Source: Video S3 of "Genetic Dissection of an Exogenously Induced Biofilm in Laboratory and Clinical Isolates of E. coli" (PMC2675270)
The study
The authors add poly-N-acetylglucosamine secreted by csrA-deleted E. coli (sPNAG) to other E. coli cells, and use genetic screens and microscopy to study what affects the cells' response to it.

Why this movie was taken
According to the caption, to film wild-type MG1655 cells that had been UV-irradiated (viable count zero) in LB medium with 0.1 U/ml sPNAG. It is transmitted-light time-lapse with a grey relief look and one panel; no fluorescent marker is mentioned. The methods put time-lapse imaging in a flow cell without flow. Images were taken every 2 min for the first 6 h. No clock or scale bar is visible in the two frames seen.

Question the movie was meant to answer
How do the number, shape, position and grouping of the cells change, if at all, over the recording?

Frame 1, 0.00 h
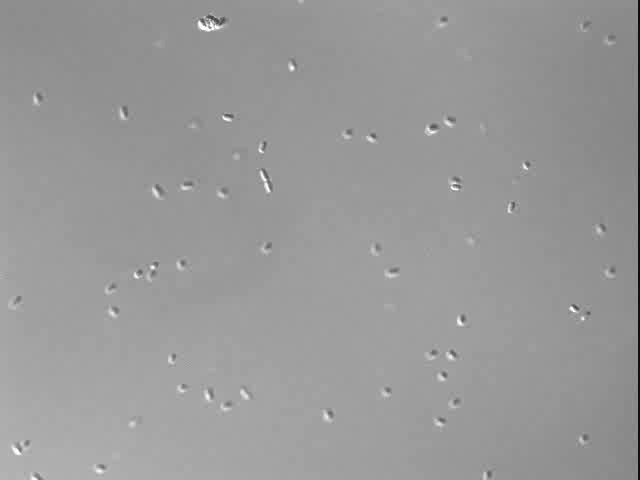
The system is a sparse population of E. coli MG1655, rod-shaped cells in a flow cell with no flow. A live rod in LB elongates, builds a septum and splits, so attached kin pile up into microcolonies. Cells can also be gathered without growth, by an adhesive that bridges their envelopes. PNAG is such a candidate: a partly deacetylated, and so partly cationic, N-acetylglucosamine polymer made by the Pga machinery. CsrA represses that machinery (PMC8151843), which is why csrA-deleted cells secrete the polymer. This recording is frame for frame the one the paper supplies as Video S2, non-irradiated cells in LB without added sPNAG. One of the two labels must be wrong, so living, untreated cells are at least as likely here as UV-killed cells with sPNAG. UV-damaged cells could still elongate, since the SOS inhibitor SulA blocks FtsZ and so division (PMC2966414).

At the start the population is mostly dispersed: roughly fifty short rods lie singly or in loose neighbourhoods. Two rods joined end to end are probably sisters at or just after division. A few cells touch, and one compact clump near the field's edge predates the recording. Blurred cells probably sit at another depth, perhaps suspended or tilted. One frame cannot show viability, attachment or any response to a treatment.

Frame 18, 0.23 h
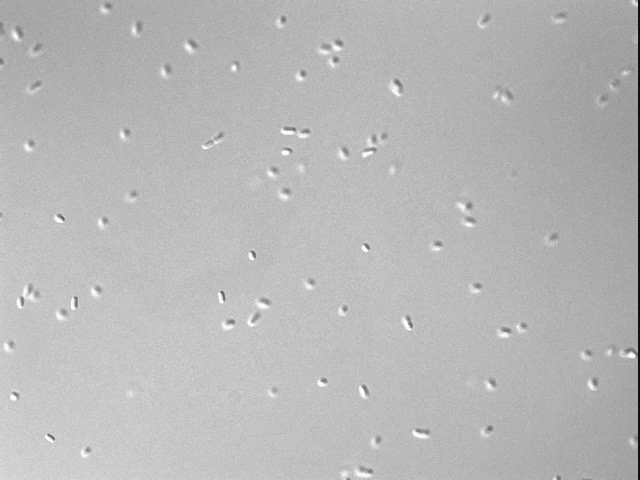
The population is still mostly dispersed short rods, with no sign yet of a growing microcolony or a net of bridged cells. No cell can be followed across the interval: neighbourhoods were replaced wholesale in two abrupt steps, and the starting clump is gone. Between steps even blurred, apparently suspended cells hold exactly still, so each image is shown repeatedly and the true interval between images is uncertain.

The cells were therefore probably never firmly attached and moved freely through the field, or the field itself changed. The rise from about fifty to roughly eighty cells cannot be read as growth: E. coli doubles in about 20 minutes at best in warm LB, and these are different cells. Two end-to-end rods show a narrow junction, probably a division stage, but it could predate the recording.

Cells remain short, so SOS-type filamentation is not evident. A few pairs and trios touch or lie close together, which chance contact or recent division explains without any adhesive.

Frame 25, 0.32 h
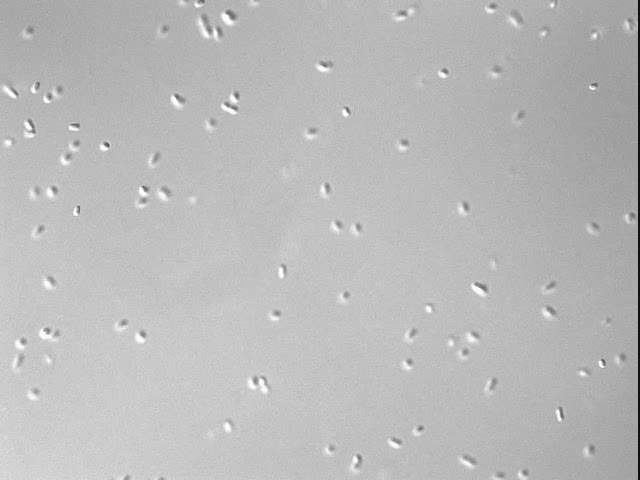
The population is still in its dispersed, mostly single-cell state, with roughly eighty to ninety short rods, about as many as before, and no expanding microcolony or spreading network. The individuals have again been exchanged wholesale, twice in this interval. Passive diffusion would probably move a micrometre-sized rod ten micrometres or more in a few minutes, farther than the gap to its nearest neighbour, and would carry many cells in or out of focus. Brownian motion of unattached cells could therefore be enough to make them unrecognisable; swimming (MG1655 can be motile), bulk drift or a shifted field could add to it. The exchange says mainly that the cells are not stuck to the surface.

A small clump and a loose group of about five rods appeared midway but are absent now. Contacts therefore exist, but nothing shows that they last or recruit more cells, as an adhesive would. The pairs and trios now present could be sisters or chance neighbours. The rods remain short, so neither SOS filamentation nor steady elongation is evident, though with no cell followed, growth and viability remain untested.

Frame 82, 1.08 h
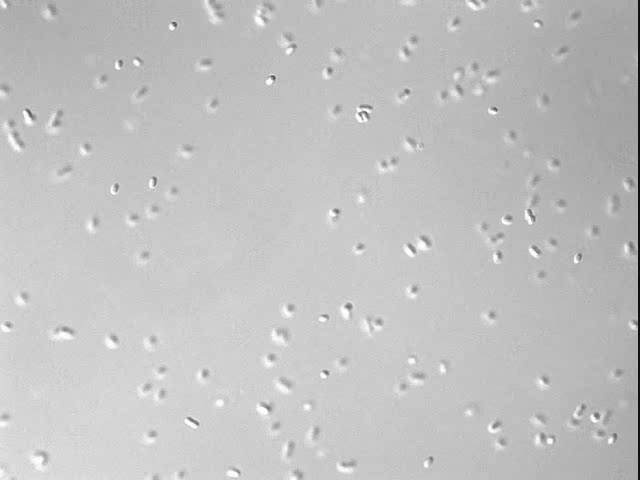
The population remains mostly single short rods, but it has become denser: roughly 140 cells are in view against 80 to 90, with the increase building unevenly while the individuals keep being exchanged. Because different cells are sampled each time, this need not be multiplication. Cells sedimenting or drifting in from the suspension could produce it, and many are still blurred at other depths. Division is also possible, though at the fastest pace known for warm LB the population would have increased about fourfold or more in 45 minutes.

Small compact clumps recur, including a tight packet of three or four rods now, but none can be followed recruiting cells. Sisters, chance contact or weak adhesion could each explain them, and most cells are not gathered.

No filaments have appeared. SOS-arrested cells that kept growing should probably be lengthening by now. The short rods would fit undamaged cells that are dividing or still in lag, but also cells too damaged to elongate.

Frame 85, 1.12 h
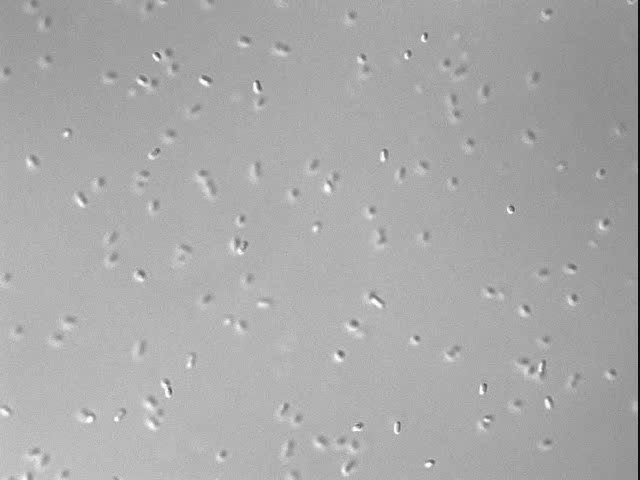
The population is still mostly separate short rods, with no sign that adhesion or division is gathering it into larger groups. The cells are held still and then exchanged in one step, with roughly 130 now in view, about as many as before or slightly fewer. A difference this small is what chance sampling of a suspension would give, so it shows neither cell loss nor a halt in growth.

The tight packet of three or four rods left with its neighbours. It may have drifted away intact or come apart, so its stability is unknown. Pairs and a loose cluster of about four are present now, including two rods joined end to end that are probably sisters. Weak adhesion or chance contact could explain the others.

The cells are still short, as expected of dividing cells, cells in lag or slow growth in a cool flow cell, or cells too damaged to elongate.

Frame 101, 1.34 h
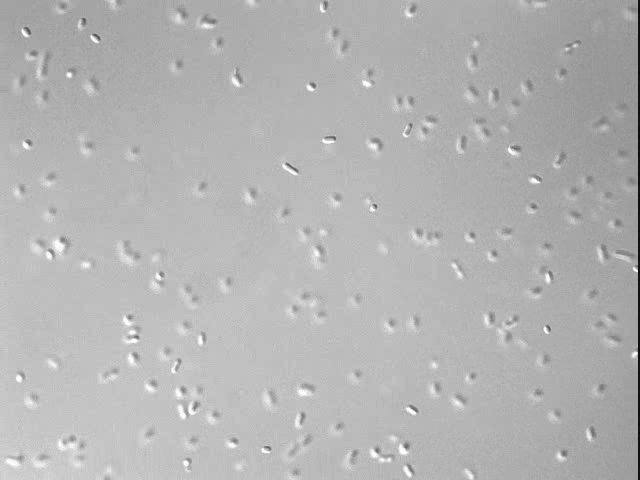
The population is still mostly separate rods, but it is denser: roughly 170 cells against about 130, after two more wholesale exchanges. The direction of change fits multiplication, but also cells settling or drifting in from the suspension, and no cell can be followed through a division.

A few rods now reach about twice the length of their shortest neighbours, including one in sharp focus and another near the field's edge. Rods seen end-on or tilted look artificially short, so part of this spread is orientation. The longest could be cells close to division or modestly elongated under SOS arrest, but they are too few and too short to call filamentation.

Midway, a tight clump and a group of three or four cells around a long rod appeared, then left with their neighbours. Small groups and end-to-end pairs are present now. Crowding alone makes such contacts more frequent, so they are weak evidence for an adhesive, and most cells remain ungathered.

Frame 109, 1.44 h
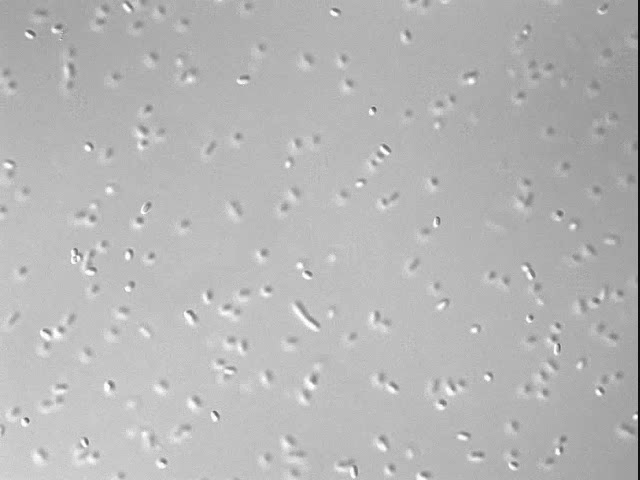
The population now includes one clearly elongated cell: a smooth, slightly curved rod about two and a half to three times the length of its neighbours, with no visible constriction. Such a cell has kept growing while division was blocked or delayed, as happens when the SOS inhibitor SulA stops the FtsZ ring from working. Two cells joined without a resolvable septum could look similar. It came in with a wholesale exchange, so its elongation was not seen. Because nearly all the others are still short, it does not show population-wide UV arrest; occasional filaments are also known in unirradiated cultures.

Roughly 210 cells are present against about 170, a difference over minutes too large to credit to division alone. The longer rise, however, remains compatible with multiplication or with cells settling from the suspension.

A compact clump of several rods appeared midway and left in the same exchange. Small pairs and trios remain scattered, so no adhesion has gathered most cells.

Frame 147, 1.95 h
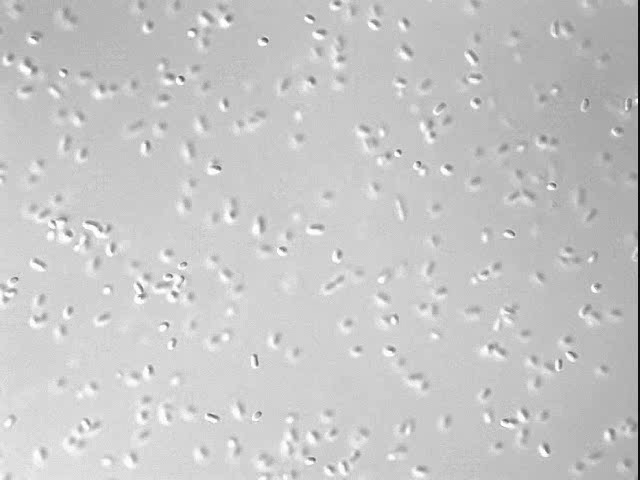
The cells are still mostly separate short rods, but grouping is more conspicuous in this sample as the population grows denser, to roughly 270 cells from about 210. Two neighbouring loose groups of perhaps eight to ten rods now lie amid scattered cells, and a tighter clump of similar size passed through midway. These exceed the usual pairs and trios, so chance crowding alone explains them less easily. Sisters staying together after division or weak adhesion could produce them. Their rods lie at varied angles and depths, unlike a tightly packed microcolony, but the groups arrived with wholesale exchanges, so their assembly was not seen.

The rise since about 0.3 h would require a doubling time of roughly an hour by the labelled times if due to division alone. It would be nearer half an hour if successive images were really 2 minutes apart, as captioned. Either is plausible growth for E. coli in LB, though settling could also supply cells. A long, curved cell appeared midway, perhaps another filament or the earlier one. Nearly all the rest remain short, which still argues against population-wide SOS filamentation.

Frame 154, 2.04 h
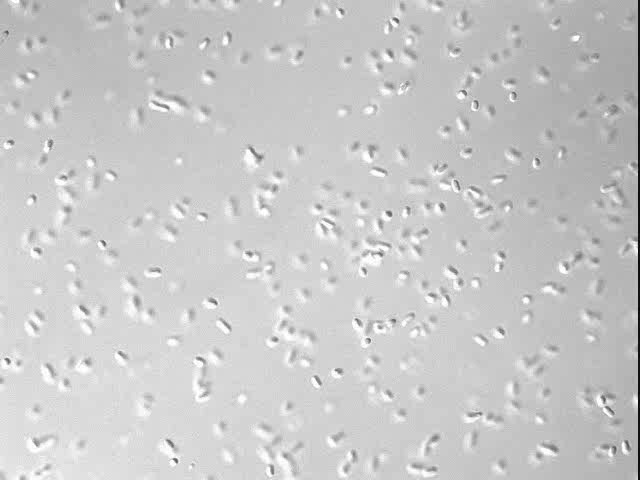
The population is still largely separate short rods, now patchier: a loose gathering of perhaps fifteen to twenty cells surrounds a compact core of a few touching rods near the middle of the field, and smaller strings and clusters lie elsewhere. The two groups seen at 1.95 h left in a wholesale exchange, and the cells that replaced them were more evenly scattered before this patch arrived. Grouping therefore varies from one sample to the next, rather than building steadily.

The core could be sisters that never separated or rods held by a weak adhesive. The looser surrounding cells lie at different depths, so many may only overlap in projection.

About 300 cells are present, slightly more than before, but over about five minutes this shows neither growth nor loss. Several rods are joined end to end, probably as sisters, but no division was seen. The cells remain short, with no wave of SOS filamentation.

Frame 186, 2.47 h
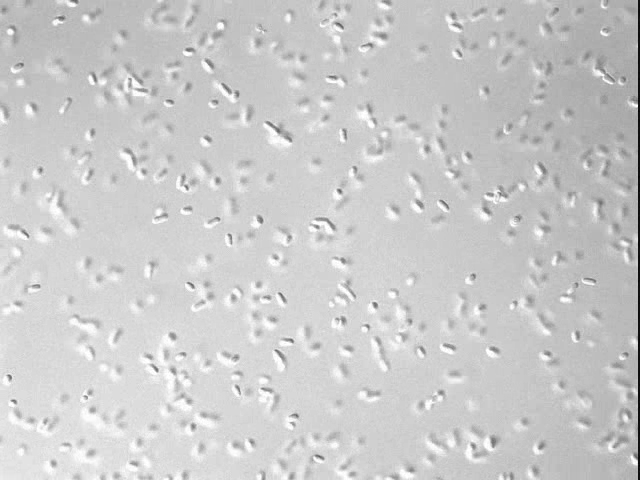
The population is still mostly dispersed and denser, with roughly 380 short rods against about 300 after several more wholesale exchanges. Since about 0.3 h the count has risen some fourfold, still a doubling roughly every hour of labelled time if division alone is responsible. Cells at many depths remain common, so they have not simply collected in one layer. That favours multiplication in the suspension over settling, though drift or a changed field remains possible. Sustained multiplication would conflict with a zero viable count and would fit the non-irradiated culture of Video S2, with which this file is identical.

Touching pairs, a compact group of about three rods and loose strings are present, but the earlier patch left and no larger aggregate has taken over. Whatever holds these groups, adhesion is not gathering most cells; sisters or overlap could explain them. A curved arc several cells long appeared midway, either a filament or a chain of rods, but short cells still predominate.

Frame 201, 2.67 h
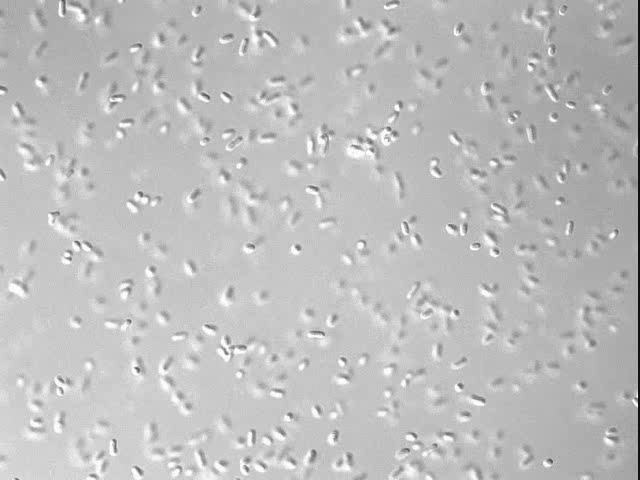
The population remains a dispersed suspension of mostly short rods, at roughly 390 cells, too close to the previous count to show growth or loss over 12 minutes. At the earlier one-hour doubling, division would add about 15%, which sampling and blurred cells could hide.

The most distinct grouping now is a compact knot of perhaps five to seven overlapping rods at varied angles, with a short string of cells beside it. A differently arranged clump occupied nearly the same place before the last wholesale exchange. It might be one loosely held clump that stayed while its neighbours changed, which would suggest attachment to the surface, but no rod matches between the two, so coincidence is also possible. The disordered packing could reflect weak cell-to-cell adhesion more readily than aligned sisters, although flexible kin or overlap at different depths would look similar.

Elsewhere, cells remain single, paired or in small groups, and no wave of filamentation has appeared.

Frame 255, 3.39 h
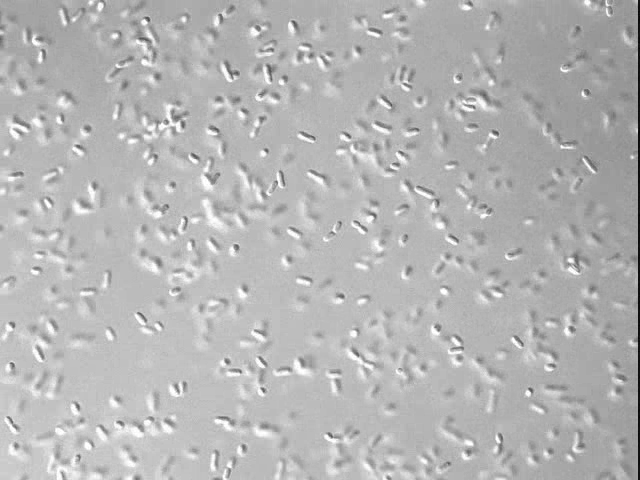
The population is still a suspension of mostly single short rods and is denser, at roughly 470 cells against about 390. A one-hour doubling would have predicted about 640, so the rise has slowed, or overlapping and blurred cells are being missed. Several rods now form end-to-end pairs with narrow waists, and a few unpinched ones are longer than their neighbours. These look like different stages of the division cycle and favour multiplication over settling alone, but no single division was followed.

A disordered group just above the middle of the field came back within about two cell lengths of the same spot after one wholesale exchange upon another, while everything around it changed. It is therefore probably a small aggregate tethered to the surface, and the coincidence I allowed earlier is unlikely. Its rods were arranged differently each time, so its contacts seem loose, and in the last images it has spread into a looser patch. The densest knot now lies well away from there and is probably another clump. Kin that stayed together or weak adhesion could hold such groups, but most cells remain free, and filaments are not spreading.

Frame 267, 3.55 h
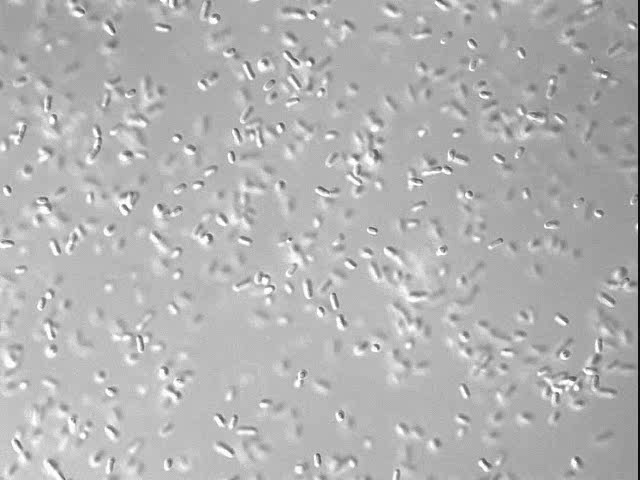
Small, disordered aggregates have become a regular part of this suspension, although most cells are still free short rods. Midway, several branched clumps shared the field with a group of roughly ten rods, some lying side by side. A wholesale exchange then removed them, and the most distinct clump now is a knot of perhaps eight to twelve rods touching at varied angles, with gaps between its arms. That open, crossed packing would suit cells sticking after collision, while side-by-side rods could be kin. In other K-12 cultures the adhesin Ag43, together with swimming, makes growing cells clump without any need for PNAG (PMC5056481), so clumps alone do not point to PNAG. Neither assembly nor recruitment was seen.

A loose group still lies near the spot above mid-field where one seemed tethered, but it is no more compact than several others, so its continuity through this interval is only probable.

The population stays near 480 cells, so no growth is detectable over ten minutes. One curved chain shows constrictions between its segments, probably sisters not yet separated rather than a smooth SOS filament.

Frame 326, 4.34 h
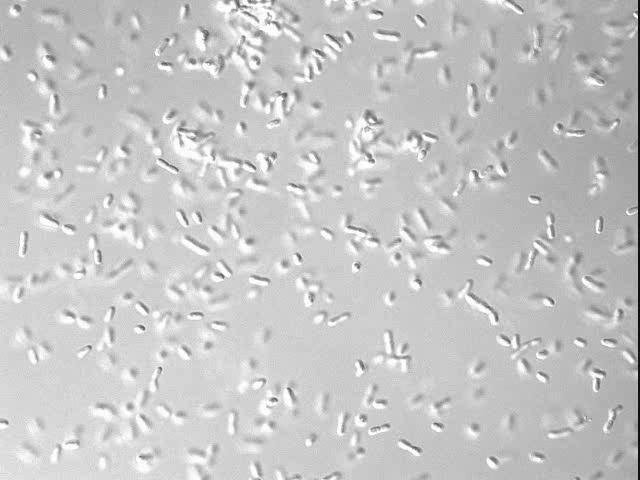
The population is now divided between free rods and persistent aggregates. One clump above mid-field recurs within a few cell lengths of the same spot after almost every exchange since 3.55 h, the spot where a group had already recurred earlier, so it is probably tethered to the surface. A second, beside it, recurs for much of the interval and shifts more. The free cells around them are replaced each time, which looks more like unattached cells diffusing, swimming or drifting past than the whole field shifting.

These clumps began as loose, blurred groups and became denser and more three-dimensional. A larger mass, perhaps twenty or more rods, now lies at the field's edge, with a rank of side-by-side rods next to it. Captured passers-by or kin that stay together could each explain this; no cell was seen joining or dividing.

The count is roughly 420, somewhat below before, though overlap in clumps hides cells, so growth may be continuing. Many rods are now visibly longer or paired, and one chain is several cells long, which suggests elongation is outpacing separation. Most cells still remain outside the large clumps.

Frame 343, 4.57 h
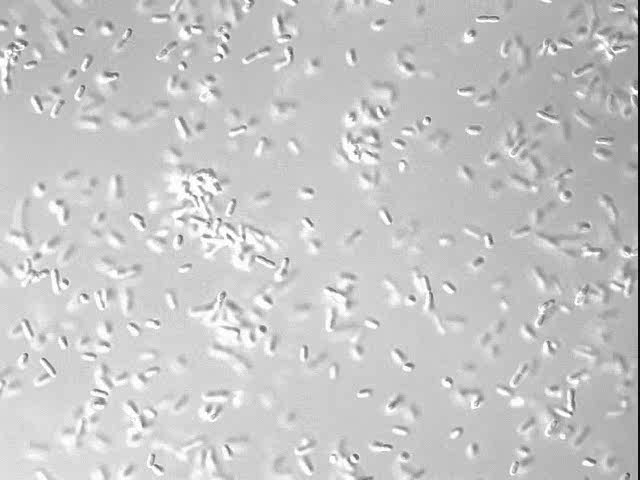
The aggregates in view are larger now, although most cells are still free. The clump above mid-field holds nearly the same position through every exchange of its neighbours, so it is probably anchored to the surface rather than drifting. Its companion can no longer be followed with confidence.

A larger mass appears in a different place after each exchange: first at the edge, then as a compact ball with a trailing strand, and now as a dense head with a long tail of perhaps thirty to forty rods. If this is one aggregate, it is mobile and deformable, but several could be passing through. A looser gathering of perhaps fifteen rods lies beside it.

Crossed rods and open arms suit cell-to-cell adhesion better than aligned growth from one founder, though no cell was seen joining and the adhesive is not identified. The count stays near 400 to 430, with overlap hiding some cells. Rods are somewhat longer than in the first hours, and neither division nor spreading filamentation is seen.

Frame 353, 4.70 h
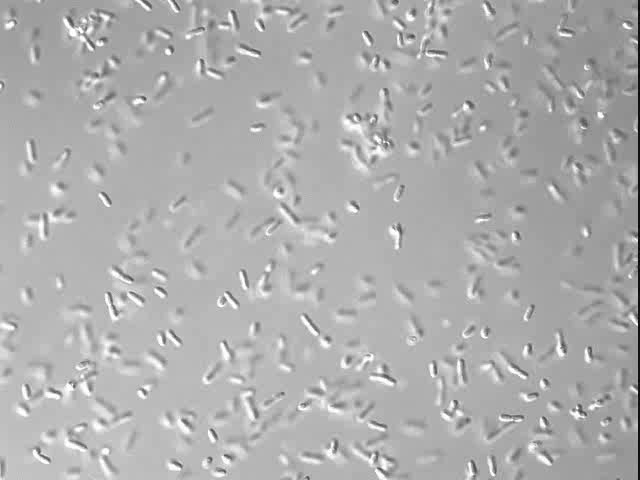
The large aggregate has left, and the population is again mostly free rods with small clumps. Midway a dense mass lay at the field's edge, with rods fanning out from it, but the next exchange of cells removed it. It was therefore probably a mobile aggregate, only passing through, so the large masses at 4.57 h described what happened to be in view.

The clump above mid-field is the exception. A group occupies nearly the same place after each exchange, shifting by only a few cell lengths, which still suits tethering to the surface. It looked sparser midway and now has perhaps ten rods in a new arrangement, so its contacts are probably loose. It shows no net growth, as steady recruitment or division of retained daughters would produce.

Roughly 400 cells remain. About one sharply focused rod in five is now clearly longer than was usual in the first half hour, and some are paired end to end, but no division or spreading filamentation is seen. Elongation therefore appears to run somewhat ahead of division.

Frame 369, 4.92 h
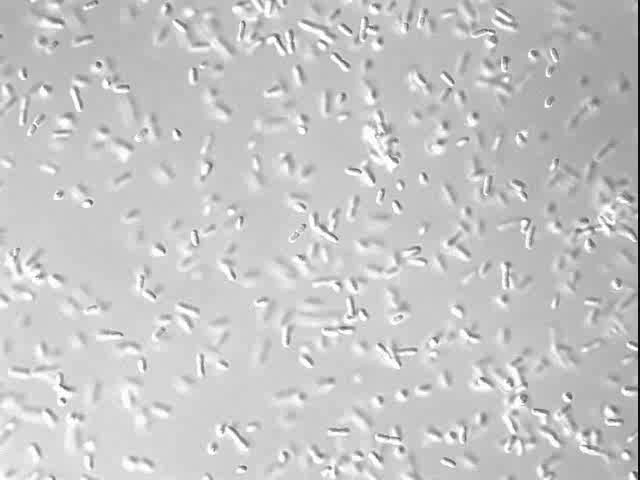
The anchored aggregate above mid-field persists while free cells keep turning over around it, strengthening the case for tethering. It stays within a few cell lengths of its earlier position through three more wholesale exchanges, but changes from an open group to a flatter clump and now a compact, elongated knot of overlapping rods. Contacts inside it therefore probably flex or rearrange. Individual rods cannot be matched, so neither capture nor division within it is shown.

A second dense clump appeared near the right-hand edge and remained close to the same place through the latest exchange, now looking looser. It could be newly settled, but one exchange is weak evidence. Other clumps came and went, consistent with mobile aggregates.

Roughly 420 to 450 cells are in view, too close to before to establish growth. Several end-to-end pairs with narrow waists suggest division, and moderately short rods still predominate. Unseparated kin or a surface adhesin could hold the clumps.

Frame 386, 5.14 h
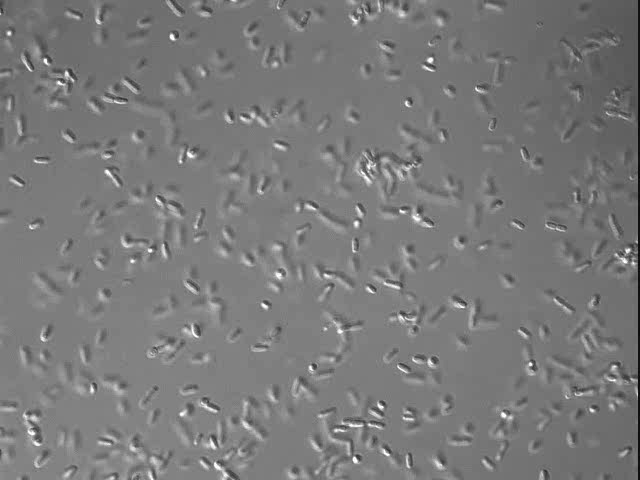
The tethered aggregate above mid-field persists through three more exchanges of its neighbours, which further supports attachment. It goes from a compact knot to a narrow wedge and now an open, arched cluster of perhaps ten to fifteen rods, so its contacts probably stay flexible. It shows no clear net growth.

A larger mass of perhaps 25 to 30 crossed rods arrived near the upper left, held its place through one exchange, then vanished in the next. Some aggregates therefore seem to linger before leaving. Such crossed packing suits weak cell-to-cell adhesion, but kin are not excluded.

The right-hand clump that looked newly settled at 4.92 h was missing in between, so the one there now is probably different.

Roughly 440 cells are in view, though dimmer illumination changes how blurred ones show. Waisted pairs, mostly unfilamented rods and one bent chain fit continuing division, not widespread SOS filamentation; no division was seen.

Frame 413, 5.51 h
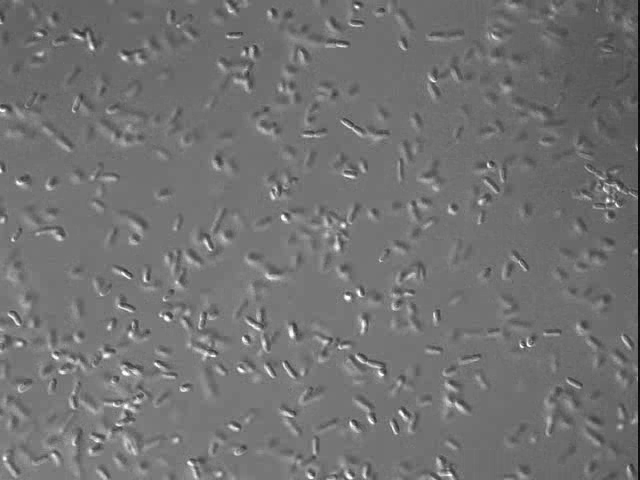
The aggregate above mid-field that seemed tethered has left: after the first exchange of free cells its place holds only scattered rods, and it does not return in the next three. After recurring at that spot through hours of exchanges, it either let go or broke up out of view; neither was seen. Its attachment was therefore long-lived but reversible.

The clump near the right-hand edge, by contrast, reappears after each of the four exchanges within several cell lengths of its earlier position, and is now an open, star-like knot of perhaps ten to fifteen rods pointing outward. It is probably the better case for loose tethering now. Unseparated kin or a weak adhesin could hold it, and no capture was seen.

The field holds roughly 460 to 490 rods and has become patchier, with cells crowding toward the lower left, probably through local drift or overlap at different depths. Several bent or end-to-end pairs and a few long rods fit continuing division, without spreading filamentation.

